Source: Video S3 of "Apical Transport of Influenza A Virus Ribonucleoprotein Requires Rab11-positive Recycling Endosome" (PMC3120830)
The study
The authors infect MDCK cells (canine kidney epithelial line) with influenza A virus, strain PR8, and study where newly made viral ribonucleoprotein (vRNP, the viral genome with its proteins) is found in the cytoplasm and how it is handled there. Live imaging uses fluorescent antibodies delivered into the infected cells, with imaging medium added at 7 h after infection.

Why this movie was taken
To view vRNP and microtubules together in living cells. The cells stably express AcGFP-α-tubulin (green, microtubules). Red is mAb61A5, an anti-nucleoprotein antibody that prefers viral RNP complexes. A non-specific control antibody is also in the green channel, so a spot present in both colours (yellow) is treated as non-specific. The file shows one cropped area three times in succession: merged, mAb61A5 channel alone, then control antibody/AcGFP channel alone. The channels were exposed alternately, 300 ms each, for 60 s, about 0.6 s per pair; the printed clock gives seconds and should restart with each part. Bleach and contrast were corrected. No scale bar in the frames shown.

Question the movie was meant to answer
How do the vRNP signals behave over time, and what is their relation, if any, to microtubules?

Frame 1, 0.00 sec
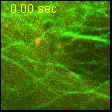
This is a patch of cytoplasm in an influenza-infected MDCK cell, filmed late enough in infection for newly made genomes to be leaving the nucleus. Each vRNP is a viral RNA segment coated in nucleoprotein and bound to the polymerase. From other work, vRNPs are exported through the CRM1 pathway and reach the plasma membrane for budding, largely in association with Rab11-positive recycling endosomes that use microtubules, although some vRNPs diffuse slowly or make short moves along actin (PMC3814596). The movie probes which behaviour dominates. Motor transport should give directed runs along a filament; free or tethered particles should jitter.

At the start, AcGFP-α-tubulin has assembled into long, gently curved microtubules, including one thick, bright stretch that is probably a bundle, over a haze likely from unpolymerised tubulin and out-of-focus filaments. mAb61A5 marks a few discrete puncta, probably clusters of vRNPs, above a diffuse signal. One small punctum lies against the bundle and another beside a thinner microtubule. The brightest lies at the edge of a thin microtubule that arches down from the bundle's end, so tubulin in the shared channel could account for its partial overlap with the control. Proximity in one frame does not show attachment; movement must test that.

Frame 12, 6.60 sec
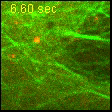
A vRNP-positive punctum switches from local jitter to fast, directed transport. The mAb61A5 punctum below the left end of the bundle lingers for about 3 s, slips away by 4.2 s, then can be followed in every frame as it crosses nearly 40% of the field in the next 2.4 s, leaving its starting place empty. Its four steps all head the same way, each 6 to 15% of the field in 0.6 s. That is hard to explain by free diffusion and suggests motor-driven cargo, probably a vesicle carrying vRNPs. The first slip follows a faint thin microtubule and the run ends close to another, but no filament is resolved under the middle of the path, so the track remains unproven there.

Other puncta behave differently: one near the upper bundle network drifts about a tenth of the field, the faint one against the bundle stays there and dims, and another reaches the cropped edge before a punctum reappears and moves inward, possibly after reversing. The brightest punctum only jitters beside the arching microtubule. Its overlap with the control channel coincides with that continuous filament, not with a separate compact spot, so it does not argue against genuine vRNP. Microtubules shift and bend slightly while the bundle persists.

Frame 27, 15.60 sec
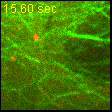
Over these 9 s the vRNP signals split into two behaviours: some puncta are held locally, while others appear only briefly. The lower-left punctum jitters and creeps slightly downward without a run, consistent with cargo tethered, paused or caught in crowded cytoplasm. Near the left edge, small mAb61A5 puncta come and go at different positions, and one shows beside the lower microtubule only around 12.6 s. They may be fast-moving cargo or particles crossing the focal plane, so I would not join them into tracks. The upper-right punctum also fades from view.

The brightest punctum shifts a little early on, then settles within a punctum's width of the outer end of the thin microtubule that arches toward it from the bundle. Once it has moved off that filament, no control signal stands above the surrounding haze, so it is probably genuine vRNP. The thinner microtubules bend and change visibility while the bundle persists, so the tracks are probably moving too. No run along a filament is resolved here.

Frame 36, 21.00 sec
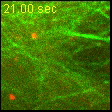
A vRNP-rich cargo enters from neighbouring cytoplasm and shows stop-and-go movement. A bright mAb61A5 punctum with little control signal, so probably genuine vRNP, appears at the lower left edge by 18.0 s, moves inward over the next 1.2 s, then stalls and slips slightly back by 21.0 s. A short advance followed by a pause suits a vesicle whose motors engage and then release or are opposed, though two or three positions cannot exclude a diffusive step. No microtubule is resolved beneath it, so a faint or out-of-focus track remains possible, as does transport without one.

The brightest upper punctum moves slightly away from the thin microtubule that reached it at 16.8 s, then partly returns, which suggests confinement rather than travel along that filament. The control channel shows no compact spot there, only haze, which favours genuine vRNP. The older left punctum dims almost in place, probably leaving focus. The bundle persists while thinner microtubules shift and fade.

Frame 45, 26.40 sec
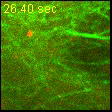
The vRNP cargo that entered near the lower left edge does not resume its inward run; it goes back. Between 21.0 and 22.2 s it withdraws toward the edge about as fast as it came in, giving up most of its advance, then hovers there with small reversals until 24.6 s. It dims at 25.2 s while still in the field and is gone by 26.4 s, so it probably left the focal plane, though it may have exited sideways. An advance, a stall and an equally quick return fit opposing motors on one vesicle; from other work, vesicles carrying dynein and a kinesin run, pause and reverse without further regulators (PMC10662051). Confined diffusion remains possible, because no microtubule is resolved beneath it.

The brightest upper punctum creeps away from the bundle until about 24 s, then mostly wavers, as tethered or crowded cargo might. Its place holds no compact control signal above the haze, so genuine vRNP remains the better reading.

Meanwhile a thinner filament becomes visible splaying from the bundle, supporting the bundle interpretation, while the long diagonal microtubule breaks into faint segments, probably by leaving focus. No punctum tracks along either.

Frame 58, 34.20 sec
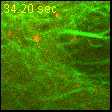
The brightest vRNP punctum reverses its earlier creep, moves back toward the bundle, then breaks away. It hardly moves until 28.8 s and advances slowly until 33.0 s toward a thin microtubule arching from the bundle's end. Between 33.6 and 34.2 s it steps about 5% of the field in a new direction, turning away from that filament's line, which is larger than any step it made while confined. This could be a tether giving way or a motor engaging on a track not resolved here; one step cannot tell. The bundle makes no matching move, so whole-field drift is unlikely. The control channel shows no compact spot with it, which supports genuine vRNP.

A faint mAb61A5 punctum flickers just beneath the bundle, staying in nearly the same place without running along it, so being near a microtubule does not by itself mean transport. By 33.0 s a small mAb61A5 punctum appears above the bundle's end and stays put in bright tubulin haze, with no distinct control spot. Another mAb61A5-dominant punctum near the left edge at 34.2 s is too brief to track.

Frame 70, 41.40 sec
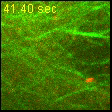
The brightest punctum, confined for most of the movie, now becomes mobile and gives the clearest link so far between vRNP signal and a microtubule. It can be followed in every frame: from 34.2 to 36.0 s it covers about 40% of the field in three steps in nearly one direction, leaving its old place empty and landing on the diagonal filament. It pauses there, backs up along the filament by about 5% of the field between 37.2 and 38.4 s, and returns. From 39.0 to 40.8 s it advances nearly 30% of the field, keeping within its own width of that filament for most of the way, before slowing near the filament's visible end.

Fast steps in one direction, separated by a pause and a short reversal, suggest motor-driven cargo, probably a vesicle. The filament's polarity is unknown, so dynein and kinesin cannot be distinguished. The first two steps of the leap have no track resolved beneath them; the last one ends on the filament.

The earlier confinement was therefore reversible, perhaps a pause between runs. Control-channel overlap during the advance lies along the microtubule the cargo rides, so tubulin explains it and genuine vRNP is favoured. The faint punctum beneath the bundle still makes no run.

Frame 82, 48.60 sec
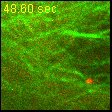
The vRNP cargo that ran along the diagonal microtubule is now parked. For the whole 7 s its mAb61A5 punctum stays by the filament's visible end, shifting by less than its own width, while the filament itself changes from nearly straight to curved, its end bending down toward the punctum. A second filament becomes visible below by 46.2 s and also slopes toward this spot, so the cargo may be held where microtubules meet. From other work, vesicle precursors in axons pause at a microtubule's end until they can move to a neighbouring one (PMC7873188). Motors competing on different tracks, motor release with tethering, or capture by actin would look the same here.

Because the punctum stays mAb61A5-dominant while still, movement between exposures cannot explain that balance. No compact control signal rises above the tubulin around it, which strengthens the case for genuine vRNP.

A smaller mAb61A5 punctum stands out near the bundle's left-hand extension at 42.6 to 43.8 s, hardly moves, and is gone by 45.0 s, probably out of focus. No new run is resolved.

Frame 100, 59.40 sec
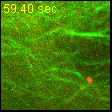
The vRNP cargo stays parked through this last stretch of the merged sequence, so its pause has lasted about 18 s, far longer than the run that brought it here. Its mAb61A5 punctum only wobbles by less than its own width and stays mAb61A5-dominant, again favouring genuine vRNP. Freely diffusing cargo would probably have wandered further, so something likely restrains it.

Support for a microtubule meeting point grows: the diagonal filament still ends beside the cargo, the second slopes in below, and a third, clearest around 55.8 to 57.6 s, rises from the other side to meet the second. That junction lies just beside the punctum rather than under it, so competing motors remain a guess; tethering to actin or membrane fits equally well. These filaments shift and change visibility while the cargo barely moves.

Fainter mAb61A5 puncta appear near the bundle around 54 s, too briefly to track. Overall, vRNP cargo alternates long confinement with brief fast moves, only some of them visibly along microtubules.

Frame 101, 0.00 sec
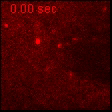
The cell has not changed here: the clock has restarted, and the same minute now replays with mAb61A5 alone. The parked vRNP cargo has therefore not dispersed; it has simply not yet made its run.

Without the tubulin signal, vRNP at the start looks unevenly packaged. A few compact mAb61A5 puncta of very different brightness stand above a diffuse haze, probably because some hold more vRNPs than others, though focus also matters. The haze could be dispersed vRNP or unbound antibody, and it thins beneath the bundle's position, where tubulin signal was also low at the end of the merged sequence, so that cytoplasm is probably thin or filled by an organelle.

The brightest punctum carries strong mAb61A5 signal, but this channel alone cannot settle its specificity. The faint punctum by the bundle looks stretched roughly along it, which could mean unresolved neighbours or movement during the exposure, but one frame cannot show transport.

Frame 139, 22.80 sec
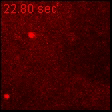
The mAb61A5-only replay confirms that vRNP cargo combines long confinement with rare fast displacement. The punctum by the bundle slips a short way in 3.6 s. From 4.2 s it appears further along nearly one line in each successive image until 6.6 s, about 40% of the field away, with no second bright candidate between, so it is almost certainly one cargo and motor transport is likelier than free diffusion. It then moves little and dims almost in place over 15 s, probably tethered while sinking out of focus.

The brightest punctum instead creeps less than a tenth of the field from its starting place in 23 s, with small reversals, as confined cargo in moving cytoplasm might.

The lower-left cargo may already touch the edge at 15.0 s. It moves in by about a tenth of the field from 18.0 to 19.2 s and has slipped only slightly back by 21.0 s. It then withdraws quickly, and by 22.8 s has given back about four fifths of that advance. Opposing motors would explain this, as would diffusion; without tubulin signal, the tracks cannot be judged here.

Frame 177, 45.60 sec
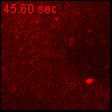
The bright vRNP cargo makes its one long journey in this interval and arrives intact. It wavers until 33.6 s, then leaves: it covers about 40% of the field between 34.2 and 36.0 s, its fastest steps about 16% of the field in 0.6 s against about 1% while confined. It rests, backs up about 5% by 38.4 s, and goes forward again to stop by 41.4 s another quarter of the field further on. By 45.6 s it has barely moved again. One bright punctum is seen at each step and its old place stays empty, so this is one travelling cargo. It stays compact and bright, so its vRNPs probably travel as one package, perhaps on a vesicle.

Both legs head broadly the same way but differ by about 10 degrees, as expected from a curved microtubule or a switch between tracks; this channel cannot tell which. Rest, directed run, short reversal and abrupt arrest fit motor engagement, opposition and release better than free diffusion.

The fainter punctum by the bundle flickers in place throughout, so transport is selective in time: neighbouring vRNP cargoes do not move together. The lower-left cargo is gone by 26.4 s.

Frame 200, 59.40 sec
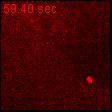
The vRNP cargo stays parked to the end of the mAb61A5-only minute, still one compact, bright package with no sign of splitting or shedding puncta. Its centre shifts by less than its own width over 14 s, so something probably restrains it.

Its outline changes more than its position. The signal is drawn out to one side until 48.0 s; around 49.2 s the cargo makes a small hop of about half its width, and from 49.8 s its long axis lies diagonally, where it stays to the end. The cargo may have pivoted about an anchor, or two unresolved vRNP clusters on one vesicle may have rearranged. Movement during an exposure could explain a single odd outline but not a lasting turn, though the particle is near the resolution limit.

The faint punctum by the bundle is visible until 48.0 s, then is barely distinguishable. Another appears above it at 54.6 s, lies slightly displaced at 57.0 s and fades into haze by 59.4 s. These suit dim vRNP clusters crossing the focal plane and do not establish transport. The control channel must still test the parked cargo's specificity.

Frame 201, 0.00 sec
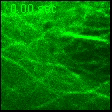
The cell's cytoplasm has not been rebuilt here: the clock has restarted, and the same minute now replays with AcGFP-α-tubulin and the control antibody alone. The microtubules already form a meeting point close to where the vRNP cargo later parks. A lower filament is joined there by one rising beside it, and the diagonal filament's bright stretch ends nearby with a faint continuation toward them. The cargo therefore probably moved into an existing network, rather than one that grew around it.

No compact control punctum as prominent as the mAb61A5 cargo stands out, which favours genuine vRNP. Because tubulin shares this channel, some of the earlier overlap may have been microtubule or haze, though a weak control spot could hide there.

Faint filaments cross the tubulin-poor area beneath the bundle, where mAb61A5 haze was also thin. That cytoplasm is thus not empty, and is probably shallow or partly filled by an organelle.

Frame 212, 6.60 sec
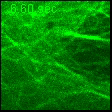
The microtubule network is remodelling in place faster than microtubules usually grow or shrink in mammalian cells, so bending and movement through the focal plane probably account for most of it. The diagonal filament changes from a gentle arch to a straighter line by 4.2 s, and faint signal continues from its end toward the meeting point where cargo parks much later. That supports a pre-existing network, but the branch rising from the junction fades after 2.4 s, so the meeting point is less constant than I implied.

Near the left edge, crossing filaments sharpen into a V, while a long filament below loses its visible continuity. The bundle keeps its place, as mutually supporting microtubules would.

No compact control spot visibly makes the early punctum's run after 4.2 s, favouring specific vRNP. A faint filament arches from the bundle's left end toward the left side, but the cargo's path at the same clock times passes well below it, by about 15% of the field in mid-run. It is therefore not the track; a faint filament leads off where the cargo first slips, and another lies near where it stops.

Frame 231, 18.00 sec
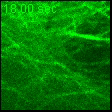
Microtubules keep flexing and moving in and out of focus while the network's overall layout holds. A long filament from the bundle's left end sharpens after 6.6 s and by 12.0 s can be followed, with gaps, well out toward the left side. Its outer part is then lost, and by 18.0 s little of it stands out. At the same clock times the bright, confined vRNP cargo lies on this filament at first and then beside its outer end, within about a punctum's width, until about 16 s. Cargo that stays put beside a track suggests that an available microtubule is not enough for transport. The early run passed well below this filament, so it was not that cargo's track.

The diagonal filament forms a nearly continuous line to the lower filament at 16.2 s, then arches again by 18.0 s. The meeting point therefore recurs well before cargo arrives. The bundle's left end dims around 12.0 to 14.4 s and recovers, which suits tilting or splaying better than disassembly.

A bright patch persists where filaments cross near the left edge, so overlapping tubulin is likelier there than control antibody.

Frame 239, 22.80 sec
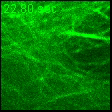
The microtubules keep pivoting and bending about points that hold, so the network flexes rather than rebuilds. The thin filament that meets the bundle's left end from above leans over by 20.4 s and stands upright again by 22.2 s, while its contact with the bundle barely moves. The diagonal filament loses its arch, reaches toward the lower filament at 19.8 to 20.4 s, then dims. The lower filament's curved continuation beyond the junction is clear until 20.4 s but not at 22.8 s, when its other end has dipped. These reversible changes within seconds suit motor or actin forces and focal shifts better than growth or disassembly.

A compact spot below the diagonal filament brightens and stays put, with faint filaments radiating from it. It may be a tubulin crossing or control antibody. No control spot visibly follows the lower-left cargo's entry and reversal, which supports specific vRNP there, though weak signal could be hidden in tubulin haze.

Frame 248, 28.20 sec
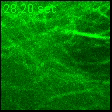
The microtubules keep flexing, most visibly where the bundle frays. Its left end looks blunt at 24.0 s, tilts at 26.4 s, and by 27.6 to 28.2 s continues into a faint filament that arches over and slopes toward the left side, while the bundle's main shaft hardly moves. Microtubules probably diverge here and swing in and out of focus, so a possible track for the confined cargo is visible only part of the time. A brighter point lies on this arch at 26.4 and 28.2 s. It could be overlapping tubulin or the cargo's weak control signal.

The diagonal filament reappears at 24.6 to 27.6 s, and the lower filament straightens at 25.2 s, then bends again, so the network still flexes reversibly.

The compact spot I described as staying put weakens and is lost by 27.6 s, when another shows nearer the diagonal filament. Shifting filament crossings explain this at least as well as one moving control particle.

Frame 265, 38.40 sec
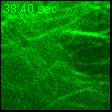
The microtubules reshape while vRNP cargo makes its run, and they offer a firmer track for the second leg than the first. The diagonal filament is patchy until 34.8 s, then by 36.6 s forms a long, nearly straight line reaching toward the lower filament. This is during the cargo's pause and before its next advance, so a path to the parking area existed beforehand. By 38.4 s it has bent again. No continuous filament bridges the first part of the leap, so its track may be out of focus, or absent; only its last step ends on the diagonal filament.

No compact control spot visibly follows that leap, favouring specific vRNP. A bright point on the diagonal filament at 34.8 s lies well ahead of the cargo's position at that moment, so it is probably overlapping tubulin.

The arching filament near the bundle is already visible as the cargo leaves its outer end. By 38.4 s it is straighter and clearer and seems to continue past the bundle's end. It may therefore cross there rather than splay from it, as I suggested. The lower filament bends into an arch, and another appears beneath it, probably entering focus.

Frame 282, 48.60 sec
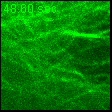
The microtubules briefly line up into a near-continuous route just as the vRNP cargo makes its second advance. At 40.2 s the diagonal filament is nearly straight, and its bright segments extend almost to the lower filament, strengthening the case for a track into the parking area. By 42.0 s the connection is patchy again, yet the cargo stays parked while the diagonal bends. By 46.8 s its end curves downward and a second filament beneath it slopes to the meeting point, so the pause outlasts these changes in the network.

A bright point at that junction at 48.6 s is probably overlapping tubulin, because at the same clock time the cargo sits about a tenth of the field away from it. No compact control spot clearly makes the run.

The arching filament runs smoothly into the bundle's left end from 42.0 s, while another branch rises away from the same end at 45.0 s. Splaying and crossing may therefore both occur there, so my switch to crossing was too narrow.

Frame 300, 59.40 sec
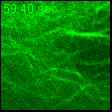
The microtubules near the parked vRNP cargo flex into a clearer crossing, but that crossing does not hold still. The bright junction point at 48.6 s weakens by 50.4 s. From 54.0 s the rising filament meets the second one nearly a tenth of the field further left, and they form a sharp fork by 57.6 s. A faint filament also continues beyond this meeting point at 57.6 to 59.4 s, so filaments probably cross here, not just end. Because the merged sequence showed the cargo barely moving over this time, rigid attachment to the crossing is less likely; another microtubule, actin or membrane could restrain it.

No compact control spot persists at the junction, which favours tubulin overlap as the source of the 48.6 s point and genuine vRNP in the cargo.

The bundle holds while thinner filaments on the left pivot or change focus. Overall, vRNP cargo makes brief fast moves between long pauses; microtubules plausibly guide some, especially the second advance, but nearby tracks do not ensure transport.

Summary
In this influenza-infected MDCK cell, vRNP-rich cargo spends most of the minute confined and occasionally makes fast, directed moves through a flexing microtubule network. The three parts replay the same 60 s. A small mAb61A5 punctum below the bundle runs about 40% of the field at 4.2 to 6.6 s, followed in every frame, then lingers and dims. Another enters near the lower left edge by 18.0 s, stalls, withdraws most of the way at 21.0 to 22.2 s and is lost by 26.4 s. The brightest punctum wavers beside the end of an arching microtubule until about 34 s, covers 40% of the field by 36.0 s, pauses and backs up briefly, advances along the diagonal microtubule by 40.8 s, then parks near a microtubule meeting point until 59.4 s. Stop-and-go movement with reversals fits vesicles whose motors engage, oppose and release; Rab11 vesicles are known vRNP carriers from other work (PMC3814596), but no vesicle or motor is labelled here. Meanwhile thin microtubules bend and change focus within seconds, while the bundle persists, so the tracks themselves move.

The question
Partly answered. vRNP signals alternate between long confinement and rare rapid displacement, best seen in the mAb61A5-only part at 33.6 to 45.6 s: the fastest steps are about 16% of the field in 0.6 s, against about 1% while confined. The strongest microtubule link is the bright cargo's second advance (39.0 to 40.8 s), which keeps within its own width of the diagonal filament for most of the way. The first two steps of the leap (34.2 to 35.4 s) and the middle of the early run have no track resolved. Other puncta sit near microtubules without running, so proximity is not transport. The bright cargo is probably genuine vRNP: its overlap with the control channel occurs where a microtubule lies under it, and elsewhere no control spot rises above the haze, whereas in Video S2 spots in mock-infected cells appear in both channels. Few runs and no microtubule or motor inhibition leave dependence on microtubules unproven. From other work, in A549 cells vRNPs keep much of their speed when microtubules are removed, although Rab11A vesicles do not (PMC6946661).

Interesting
1. The bright cargo parks beside a microtubule meeting point for about 18 s while the filaments shift, and it turns once in place at about 49 s. Competing motors could hold it, as could a filament end, actin or membrane. I am sure of the pause, unsure of the cause. Many tracks scored for pauses at crossings and ends, with dynein or kinesin inhibition and actin disruption, would test this.

2. Neighbouring puncta move at different times: the faint one beneath the bundle stays put during the bright cargo's journey. Motor engagement may be regulated cargo by cargo, perhaps through Rab11 and its adaptors; in other work, influenza infection reduces dynein on Rab11A and increases its arrest (PMC6946661). I am fairly sure of the asynchrony, but the mechanism is a guess. Imaging vRNP with Rab11 and a labelled motor would test it.

3. Thin microtubules flex repeatedly while the bundle persists. Moving filaments might bring tracks to waiting cargo or shift tethered cargo. I am fairly sure of the flexing, though focus changes contribute; its effect on cargo is speculative. Fast volumetric imaging, with and without actomyosin inhibition, could separate these.

